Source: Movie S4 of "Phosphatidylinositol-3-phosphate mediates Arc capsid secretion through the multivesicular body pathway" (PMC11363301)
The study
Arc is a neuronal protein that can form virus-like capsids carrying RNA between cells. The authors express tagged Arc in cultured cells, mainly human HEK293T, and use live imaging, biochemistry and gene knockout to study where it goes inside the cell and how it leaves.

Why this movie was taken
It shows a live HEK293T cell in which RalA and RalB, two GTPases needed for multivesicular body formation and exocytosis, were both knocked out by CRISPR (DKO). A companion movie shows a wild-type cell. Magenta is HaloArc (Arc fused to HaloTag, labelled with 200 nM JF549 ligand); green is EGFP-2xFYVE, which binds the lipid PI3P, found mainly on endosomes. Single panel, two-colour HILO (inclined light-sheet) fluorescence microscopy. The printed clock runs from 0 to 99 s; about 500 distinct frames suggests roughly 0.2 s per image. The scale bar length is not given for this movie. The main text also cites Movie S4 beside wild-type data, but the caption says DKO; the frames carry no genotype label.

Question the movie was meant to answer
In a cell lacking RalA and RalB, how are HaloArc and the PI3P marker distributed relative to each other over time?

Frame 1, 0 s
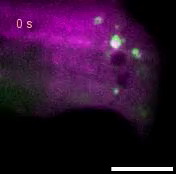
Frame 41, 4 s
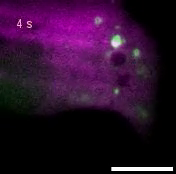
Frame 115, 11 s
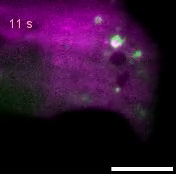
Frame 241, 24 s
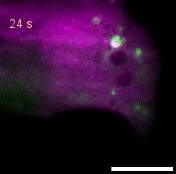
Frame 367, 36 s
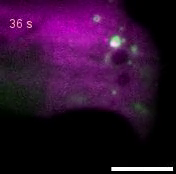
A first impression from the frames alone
HaloArc occupies one side of a structure that is PI3P-positive throughout, and the two-part pattern turns as a unit. Frames: an Arc-rich part and an Arc-poor PI3P cap meet at a fairly sharp border for most of the first 50 s. The border is nearly level at 49 s, slanted by 53-54 s, blurred at 60 s, back by about 64 s and nearly level again at 77 s. Cap and Arc-rich side swing together and never slide apart. A fixed offset between channels would not rotate, and other endosomes do not show the same cap. Inference: Arc may form a stable patch or domain on one PI3P endosome (for example at a coat or ESCRT-rich area, or as an assembly held against one side), or two PI3P organelles with different Arc loads may be firmly docked. PI3P alone therefore does not predict where Arc collects. The background does not mention such polarity.

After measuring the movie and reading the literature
Lopsided Arc on endosome partly image misalignment
In one cell, the Arc protein looks gathered on one side of a bright endosome, but a small shift between the red and green images explains part of this, the two-part pattern hardly turns, and the cause of the remaining lopsidedness cannot be told from this movie.

The large PI3P-positive endosome in this one cell does look two-toned. FYVE covers it almost evenly, while Arc is two to three times brighter on the lower-left than on the upper-right in all 11 blocks sampled over the first 80 s. That part of the first reader's account stands.

The biological reading needs three tests: that the pattern turns as a unit, that other objects lack it, and that correcting registration leaves it in place. The first came out against it. The Arc gradient stays within 108-127 degrees until about 85 s, and does not change between the frames named for the swing. The fitted border shifts there by about ten degrees, close to its scatter, while the body's outline changes. A slow drift of the Arc centroid remains possible. The border's sharpness is also suspect, because red steps in pixel pairs as compressed colour would.

The second test is mixed. Arc lies below FYVE in 28 of 37 small-object measurements in this movie and 41 of 61 in the wild-type movie, but by a median of only half a pixel, against 1.25 and 1.0 for the large bodies. Both large wild-type bodies are displaced to the same lower-left side. Holes and masked whole-cell registration suggest 0.5-1.25 pixel here, while the ring at the top gives none or the reverse. The channels were imaged on separate halves of one camera, and I found no bead registration described. FYVE is flat-topped in the published profiles, so a small shift leaves a green rim. A one-pixel shift of a centred spot would give a far/near ratio of 0.40-0.60.

The third test cannot be completed without raw, bead-registered data. With one pixel corrected, the patch is still 1.4-1.9 pixels off centre and the ratio about one half until about 80 s; the offset then falls, which no fixed shift can do. Brighter cytosol on the left (138 against 78) could supply some of this, as could two overlapping organelles or a real Arc patch. The residual is leftward in the wild-type bodies too, which keeps under-correction possible.

The paper shows this cell in Fig. S8E, plotting an off-centre Arc peak and describing only overlap. Notch is already known to form patches on FYVE-marked endosomes. What is seen is a lopsided Arc signal in one body; its cause is untested. I think misalignment with a flat-topped marker is the single likeliest main cause, at about even odds, and would not build on the polarity without registered data.

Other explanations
1. Real one-sided Arc patch on or in one endosome, about 20%. For: residual after correction and late weakening; the body exceeds the small objects. Against: same side in 3 of 3 FYVE bodies, residual leftward in all three; no clear rotation. Needs raw registered data.
2. Two docked or overlapping PI3P-positive organelles, about 15%. For: elongation (aspect ratio 1.36 at frame 761), shallow dip in the FYVE plateau of Fig. S8E. Against: no separation in 99 s. Needs volume imaging.
3. Uneven surrounding cytosolic Arc, about 15%. For: in S4 background left of the body is 138.5 and right 77.7, matching the leftward residual. Against: in S3 the top body has brighter Arc to the right (90.6 v 115.7) yet a leftward residual.
4. GFP bleed-through as the whole signal: unlikely, since Arc differs two- to threefold at nearly equal FYVE.

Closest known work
Nearest opened: PMC10868400. In Drosophila cells Notch occupies discrete patches on 2xFYVE-marked endosomes, moving with the membrane domain in live imaging. Same: protein patch on an otherwise PI3P-positive endosome. Differs: other protein and organism, patches placed on a resolved ring.
PMC11363301 (source, opened): same body and markers, off-centre Arc peak plotted, no polarity claim.
PMC5954143 and PMC9576791 (openings seen in a search only, not opened): chromatic shift and image-splitter errors need correction.
Left as new, if real: only that Arc would be the patchy protein.

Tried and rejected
Rotation as evidence against misregistration: not supported. Registration as the complete explanation: rejected. Uneven cytosol as the sole explanation: not supported by the S3 top body. Repeated frames: none among kept frames (minimum difference 2.2). Outer cell edge as registration reference: gives 1.75-2.25 px, not used because the two cytosolic signals need not end together. Ring at the top of S4: gives -1 to 0 px, against a uniform downward shift. Bleaching as cause of late weakening: not settled; mean cytosolic Arc is flat (96-101). A check returned no output and was rerun as a check.

